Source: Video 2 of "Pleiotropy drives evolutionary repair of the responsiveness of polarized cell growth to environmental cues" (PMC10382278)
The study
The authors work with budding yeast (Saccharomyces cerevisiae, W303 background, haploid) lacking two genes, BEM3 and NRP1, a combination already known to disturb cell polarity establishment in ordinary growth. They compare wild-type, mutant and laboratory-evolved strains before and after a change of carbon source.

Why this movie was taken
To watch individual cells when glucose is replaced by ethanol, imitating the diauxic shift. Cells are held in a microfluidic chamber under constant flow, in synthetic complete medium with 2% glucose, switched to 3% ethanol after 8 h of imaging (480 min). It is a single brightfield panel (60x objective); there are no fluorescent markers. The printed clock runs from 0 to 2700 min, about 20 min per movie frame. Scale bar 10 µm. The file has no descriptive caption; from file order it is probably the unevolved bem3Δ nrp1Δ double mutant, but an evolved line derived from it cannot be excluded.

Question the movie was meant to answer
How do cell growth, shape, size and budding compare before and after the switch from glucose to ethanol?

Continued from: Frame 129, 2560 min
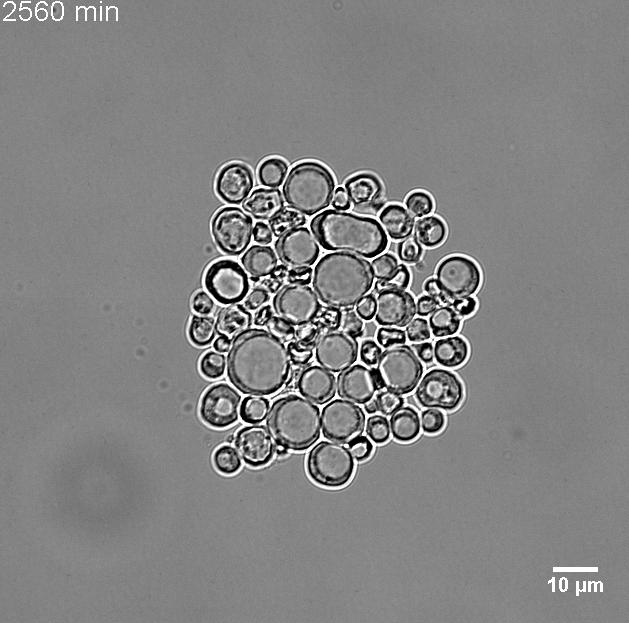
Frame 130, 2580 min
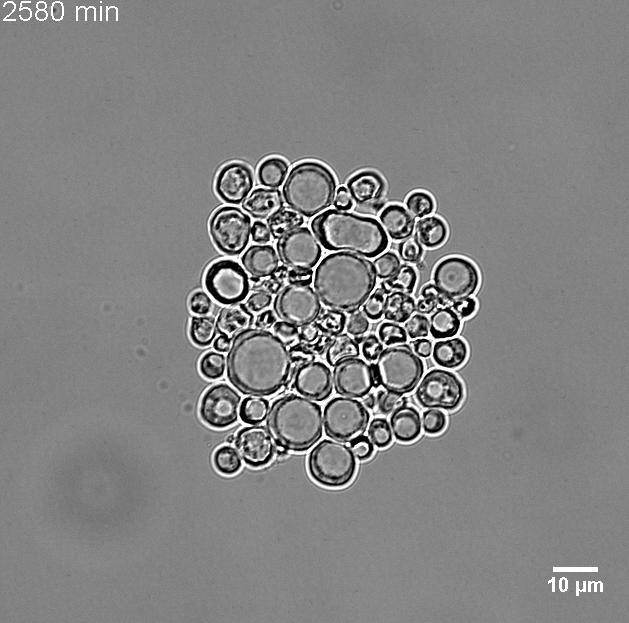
Failure now reaches the colony interior, where two mid-sized survivors collapse within the same 20 min. The smooth cell right of the lower-left interior giant drops from about 9 µm to a granular, roughly 6.5 µm remnant; another of about 8.5 µm, further right, shrinks to about 6.5 µm. Either shrinkage implies losing around half the volume or more, fitting abrupt turgor loss. The first showed no thick refractile rim beforehand and lost its smooth vacuole in the same step, so a visible rim stage and delayed vacuole breakdown are not universal. The second already looked mottled at 2560 min and may have been deteriorating.

Intact cells below the first remnant move up into the vacated space, and a squeezed cell below the second broadens, as expected when pressure from a turgid neighbour disappears. Loss of support might stress neighbouring walls, but that is a guess.

The fused pair holds near 17 µm. The intact giants are still enlarging, with the lower-left interior one at about 14.5 µm and the large upper one at about 12 µm, but I see no convincing new bud.

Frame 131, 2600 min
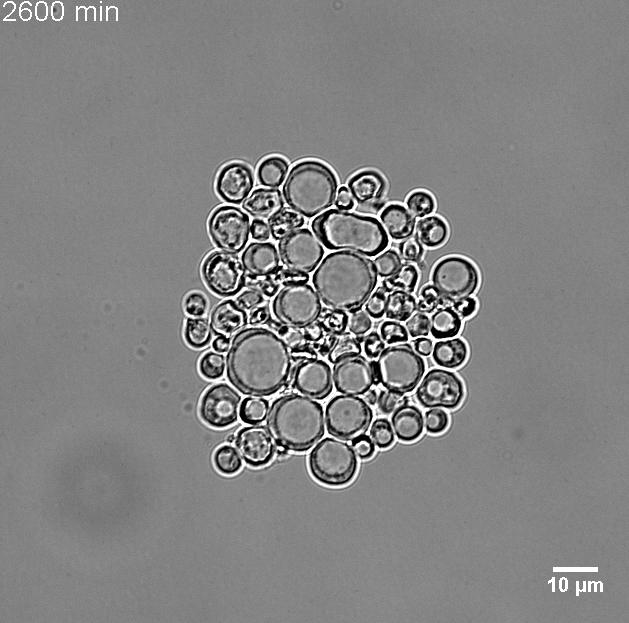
The failing left-edge cell with the thick refractile rim now loses its vacuole, a second example of water loss and vacuole breakdown as separate steps. It had shrunk from about 12 to 9.7 µm by 2440 min and kept a smooth centre through 2580; by 2600 it is granular throughout, yet still roughly 9 by 9.5 µm. The gap here is about 140 to 160 min, longer than in the topmost left cell, so the delay varies. The rim also thins and loses contrast, as expected if vacuolar fluid mixes with and dilutes a cytoplasm concentrated by earlier shrinkage. Leakage through a permeable plasma membrane would look similar.

This cell shifts about 2 µm along the edge, and two small cells below it are pushed outward by about 1 µm. Repacking around collapsed cells could do this, helped by pressure from intact cells that are still swelling, such as the large upper one, now just over 12 µm. The fused pair stays near 17 µm with its compartment intact, and I see no convincing new bud.

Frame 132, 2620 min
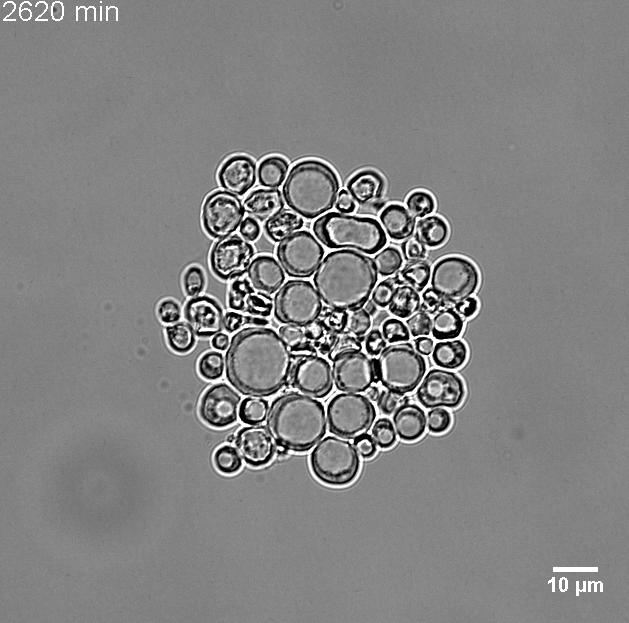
The survivors' stored pressure is probably released as a sudden repacking of the left side, not as growth. The granular left-edge cells slide upward by about 2 to 4 µm, the one below them moves outward by roughly 5 µm, and two small neighbours go with it. An elongated cell now outside this group is most likely the small interior cell that sat beside them, squeezed out rather than newly budded. The flattened remnant between two smooth, turgid cells also leaves, and those cells close the gap. Dead cells that no longer push back leave a weak zone; swelling of the intact interior would load it, and medium flow or loosened adhesion could trigger the slip.

The fused pair now loses volume. Its body shortens from about 17 to 16 µm, its smooth compartment shrinks from nearly 14 to about 11 µm, and the refractile rim thickens at the ends. This renews the case for water loss with the vacuole still intact. The lower-left interior giant stays smooth at about 14.5 µm, the upper giant reaches about 12.6 µm, and I see no convincing new bud.

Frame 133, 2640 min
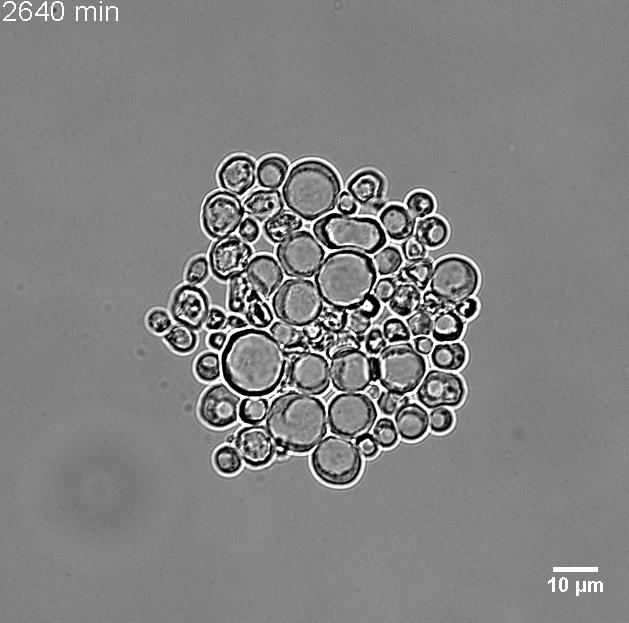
Stress reaches the large interior cells that had seemed most stable. The lower-left giant develops a thick refractile rim all round and loses only about 3 to 5% of its diameter, ending at about 14 µm, so roughly a tenth or more of its volume is gone with its smooth vacuole intact. That fits water loss concentrating the peripheral cytoplasm, the stage that preceded vacuole breakdown in some earlier cells, though collapse is not yet visible. The big central cell darkens more weakly along one side and may shrink slightly. Beside it a small body becomes strongly refractile where only faint contrast lay before, probably a failing or newly exposed cell rather than a bud.

Other cells go on swelling: the large upper cell reaches about 13 µm and the right-edge cell about 11 µm, each up by about 0.4 µm in 20 min.

Repacking continues on the left, where granular cells move outward by up to 4 µm. A smooth neighbour turns teardrop-shaped as its vacuole follows the point, probably passive deformation into a weak gap rather than polarised growth.

The fused pair holds near 16 µm, and I see no convincing new bud.

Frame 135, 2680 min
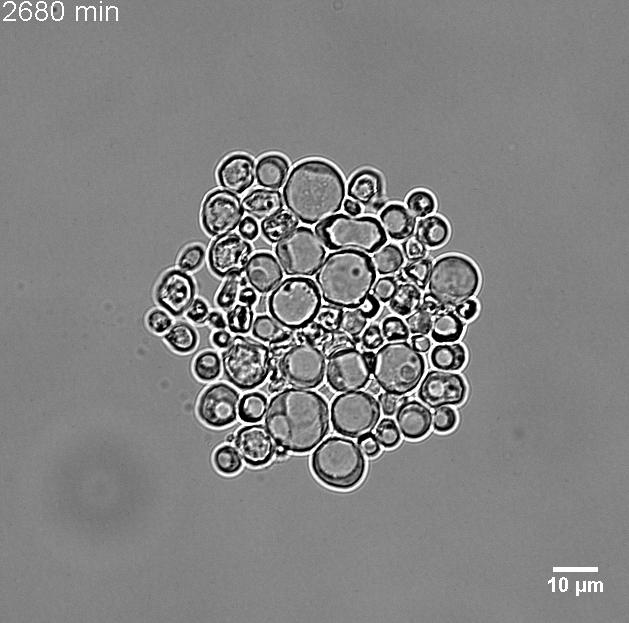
The lower-left giant now completes the sequence its rim suggested: it keeps a smooth vacuole and nearly full size through 2660 min, then by 2680 is granular throughout and falls from about 14 to 11 µm. It has lost roughly half its volume. Sudden membrane failure is likely, with loss of turgor and vacuole breakdown in the same 20 min step. A rim thus preceded collapse by about 40 min here, shorter than in some earlier cells. The interior cell left of the big central cell shows speckles at 2660 and a thick rim by 2680 with little shrinkage, so it may be next.

Other cells still hold turgor: the large upper cell swells from about 13 to 13.5 µm, and neighbours shift into the giant's space. The teardrop cell rounds up again, supporting passive deformation over polarised growth.

Several vacuoles gain internal boundaries or round inclusions, notably in the large bottom cell, possibly through vacuole fission or lobing, though overlap could mimic this. I see no convincing new bud.

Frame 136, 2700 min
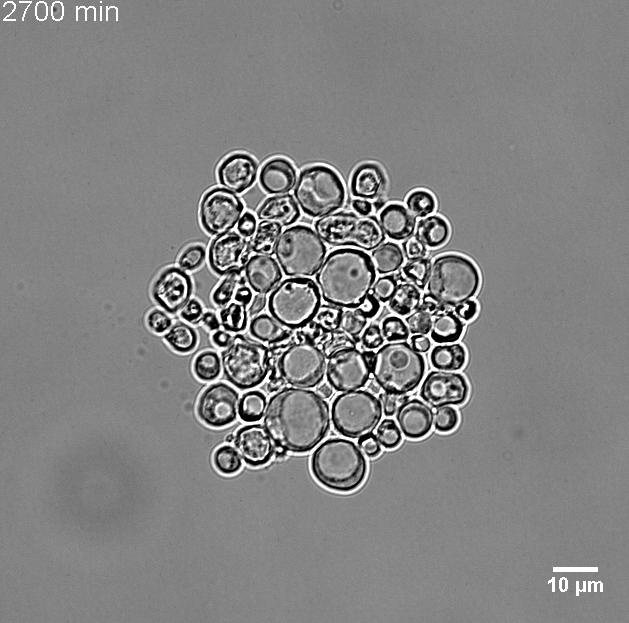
The two biggest bodies in the upper colony fail in the last 20 min. The large upper cell, still swelling at 2680 min with no thick rim, drops from about 13.5 to 11 µm, losing nearly half its volume. Its smooth compartment survives but turns lobed, so again turgor probably falls before the vacuole breaks down. The fused pair shows the later step: already shrunken, it turns granular throughout and shortens only to about 15 µm. Its waist returns, as if the old neck still shapes the wall.

The big central cell's rim thickens with little shrinkage, suggesting it too is losing water. Vacuoles elsewhere stay dynamic: the bottom large cell's internal boundaries resolve into one compartment, and an inclusion shifts within a right-interior cell. This favours real vacuolar structures over overlap.

The movie ends with no convincing new bud: on ethanol these cells mostly enlarge, then many fail, although without wild type this cannot be assigned to the mutations.

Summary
Budding yeast multiplies by focusing Cdc42 at one cortical site and directing secretion into a bud. On glucose (0–480 min) the cells did this repeatedly: about eight bodies became roughly 40 by 360 min, with some elongated buds, a daughter that swelled to 10 µm without a clear bud, and two probable deaths. Removing glucose stopped budding and growth almost at once. Small buds stalled while vacuoles apparently fused, and little grew until about 1100 min, probably a lag while respiratory and gluconeogenic metabolism was established.

From about 1140 min many cells swelled nearly evenly, and some later reached 12–14 µm. One right-edge bud probably grew, perhaps resuming after a stall, but no other was convincing. Volume gain thus outran division, through a G1 block, failed polarisation or vacuole filling.

Losses accumulated from about 820 min, with a burst at 2440–2460 min, as cells abruptly shrank and turned granular, suggesting lost turgor. Growth did not stop then: several intact cells gained diameter about three to five times faster after 2460 min. A cell near the bottom grew from about 10 to 14 µm between 2280 and 2700 min.

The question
The movie partly answers it. Before the switch, cells grew and budded with a mean doubling near 2.4 h, mostly at 4–10 µm, with round, pear-shaped and elongated forms (0, 20 and 360 min frames). After it, budding nearly ceased; growth paused for about 10 h, then resumed mainly as rounded swelling (700, 1040, 1380 and 2280 min). Many cells, large and small, then shrank and deformed (2460, 2580 and 2700 min).

The paper's other movie, probably wild type by file order, helps. Its cells doubled in roughly 90 min on glucose, paused for a similar time, then swelled too, and some turned refractile and collapsed. So lag, swelling and some death are probably not specific to this strain. But there new buds appeared on ethanol by about 1380 min and cells at the colony edge kept proliferating. Poor return to budding is therefore the likeliest difference, though both strains are unlabelled, crowding increases, and brightfield shows neither polarity, cell-cycle stage nor viability.

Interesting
First, the swelling and collapse resemble a polarity failure described elsewhere: most bem1Δ cells grew isotropically without polarising, became very large and often lysed (PMC4630673). The same route here is a guess, with low to moderate confidence. Cdc42 and Whi5 reporters with single-cell dry mass and vacuole volume would separate failed polarity, G1 arrest and vacuolar filling.

Second, a waisted pair had two separate outlines until 1800 min, merged by 1860, and joined its vacuoles at 2380–2420 min. A stalled bud's neck may have widened, or a septum may have broken. I am fairly confident of shared contents, less so of the cause. Septin and plasma membrane markers, with photobleaching across the neck, would test this.

Third, two left-edge cells lost volume about 80–160 min before their smooth vacuole disappeared, although other cells did both within 20 min. Turgor loss and vacuole breakdown may be separable steps of death; confidence is moderate. Propidium iodide with vacuolar membrane and pH reporters would order the events.

Fourth, faster swelling began close to the burst of failures, and the other movie's expansion also rose at about that time. A change in the medium reaching the chamber could explain both, but nothing recorded reports one. A flow tracer and a repeat of this period would test it.

